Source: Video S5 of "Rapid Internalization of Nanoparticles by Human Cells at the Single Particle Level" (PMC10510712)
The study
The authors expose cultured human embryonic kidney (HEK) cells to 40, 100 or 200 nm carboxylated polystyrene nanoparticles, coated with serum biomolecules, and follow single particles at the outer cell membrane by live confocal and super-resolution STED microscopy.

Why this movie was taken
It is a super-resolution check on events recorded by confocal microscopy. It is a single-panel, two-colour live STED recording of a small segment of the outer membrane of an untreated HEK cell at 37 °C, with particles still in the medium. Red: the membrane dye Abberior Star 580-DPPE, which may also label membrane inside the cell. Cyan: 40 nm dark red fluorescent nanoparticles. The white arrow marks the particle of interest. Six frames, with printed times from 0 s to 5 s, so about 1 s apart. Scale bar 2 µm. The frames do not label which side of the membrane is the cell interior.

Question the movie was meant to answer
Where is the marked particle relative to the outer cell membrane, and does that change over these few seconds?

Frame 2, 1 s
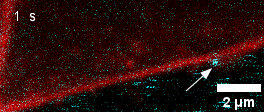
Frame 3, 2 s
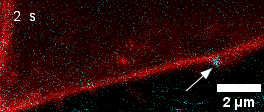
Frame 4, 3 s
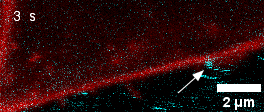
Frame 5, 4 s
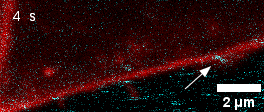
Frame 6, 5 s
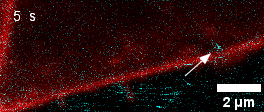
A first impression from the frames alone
Nanoparticle signal changes side of the HEK cell membrane between two frames, with no resolved pit, bud or DPPE coat. Seen: at 1-4 s the compact signal lies on the outer flank of the DPPE band; at 5 s a weaker compact signal lies about 0.3 µm inside the midline, and the band remains continuous where the arrow leaves it visible. Known: a clathrin-coated pit normally takes about a minute, while uptake within seconds has been reported for small polystyrene particles in another cell line. Inference: one particle may have crossed in about 1 s or less, by a small fast carrier below resolution or directly through the bilayer. The contact lasting about 3-4 s would be a short preparatory stage. The evidence is one frame inside.

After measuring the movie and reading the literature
Nanoparticle seems to cross membrane within seconds
In one recorded event, a 40 nm particle sits on the outer edge of a human cell's membrane for about three seconds, overlaps the membrane for one frame and is seen just inside in one last frame, which is the rapid uptake the source paper already reports, and the movie cannot tell whether a small membrane bubble carried it.

What cannot be tested comes first. This is one event in one cell, with the particle inside in one frame of six. There is no depth information, no follow-up and no perturbation of 40 nm particles under STED. Mechanism is therefore inferred.

The change of side is there. The marked signal lies about 260-270 nm on the medium side of the membrane midline at 1-3 s, 128 nm outside it at 4 s, and 277 nm inside at 5 s. The band does not drift, and the 5 s spot is over 12 standard deviations above interior background and not a streak. The first reader's wording needs one correction: at 4 s the signal already overlaps the band.

Several measurements weaken the inference. A dim skirt of labelled membrane lies on the medium side at this site in all six frames, before the particle arrives as well as after, so the surface there is folded or sloping. The background-corrected signal is about halved at 5 s. The particle jumps 300-400 nm sideways, so its identity is assumed. One other interior cluster of similar strength appears elsewhere at 4 s.

'No pit and no coat' is true but says little. Artificial spots of 30 grey were found a third of the time and 60 grey almost always. Scaling from the band, with an assumed 700 nm section, an 80 nm vesicle would give about 22 grey and a 100 nm one about 35. Most 80 nm carriers would be missed. No inward dent is seen, but a 100 nm dent would be found only 29-67% of the time. At 5 s the band deviates 81 nm outward; the printed arrow lies beside it and I cannot explain it further.

Two of five other movies, S4 and S6, show 100 nm particles changing side within one 1.3 s interval. The other three are too slow.

The source already reports this. Figure 3f is this movie, called internalization by 4 s after adsorption. S11 says most particles enter without a visible coat. Direct permeation is argued against with 4 °C and 28 of 30 particles on Nile red membranes, both with 100 nm particles. Cytochalasin D and cholesterol depletion do lower 40 nm uptake. Uptake within seconds was published earlier for other cells (PMC3637372).

Verdict: rapid uptake in an unresolved carrier, about 60%; a particle on sloping membrane, about 23%. Only the cautions are new.

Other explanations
1. Geometry: the particle stays outside, on sloping or folded membrane, and moves in depth. About 23%. For: skirt at the site in 6 of 6 frames, signal halved at 5 s. Against: the skirt is only on the medium side, so a particle above or below the cell should be largely out of the optical section (inference). Not testable without z.
2. Two particles: one leaves, another appears inside. About 11%. For: about 1 s sampling, sideways jumps, elongated 4 s signal, one similar interior cluster elsewhere. Against: same x at 4 and 5 s (217.7, 217.8); only 1 other such cluster in six frames of about 11,500 interior pixels, so a chance match at the site is unlikely.
3. Direct passage through the bilayer. About 3%. For: no coat or inward dent detected, but both tests miss small structures; 2 of 30 particles in the source lay off Nile red membranes. Against: 4 °C, actin and cholesterol results.
4. Noise, drift or single-line streak. About 2%. Against: over 12 sd above interior mean; horizontal/vertical ratio 1.26 against 4.55 for a free-particle streak; no drift.

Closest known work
PMC10510712 (opened; source): same movie, conclusion, missing coat and alternatives. Left as new: only a coat and pit detection limit and the skirt at this site, i.e. cautions, not biology. PMC3637372 (opened), nearest outside paper: dynamin-dependent uptake of polystyrene (including carboxylated) nanoparticles within seconds in HEp-2, also HeLa and mouse embryonic fibroblasts; same speed and particle class, but bulk fluorescence rather than single-particle crossing. Pair-correlation studies with internalization in 0.5 s or less are known only as cited by the source (refs 20, 50), not opened.

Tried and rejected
Drift: rejected, 0 px in 5 of 5 frames. Noise: rejected by disc-sum statistics. Free-particle streak: rejected for the 5 s spot. Chance interior cluster: disfavoured, 1 other in six frames. Pit: no inward dent in 6 of 6 frames; injected 200 nm dents found 54-100%, 100 nm dents 29-67%. Coat: none, but injections show weak sensitivity. Six literature searches gave no closer open paper than PMC3637372.

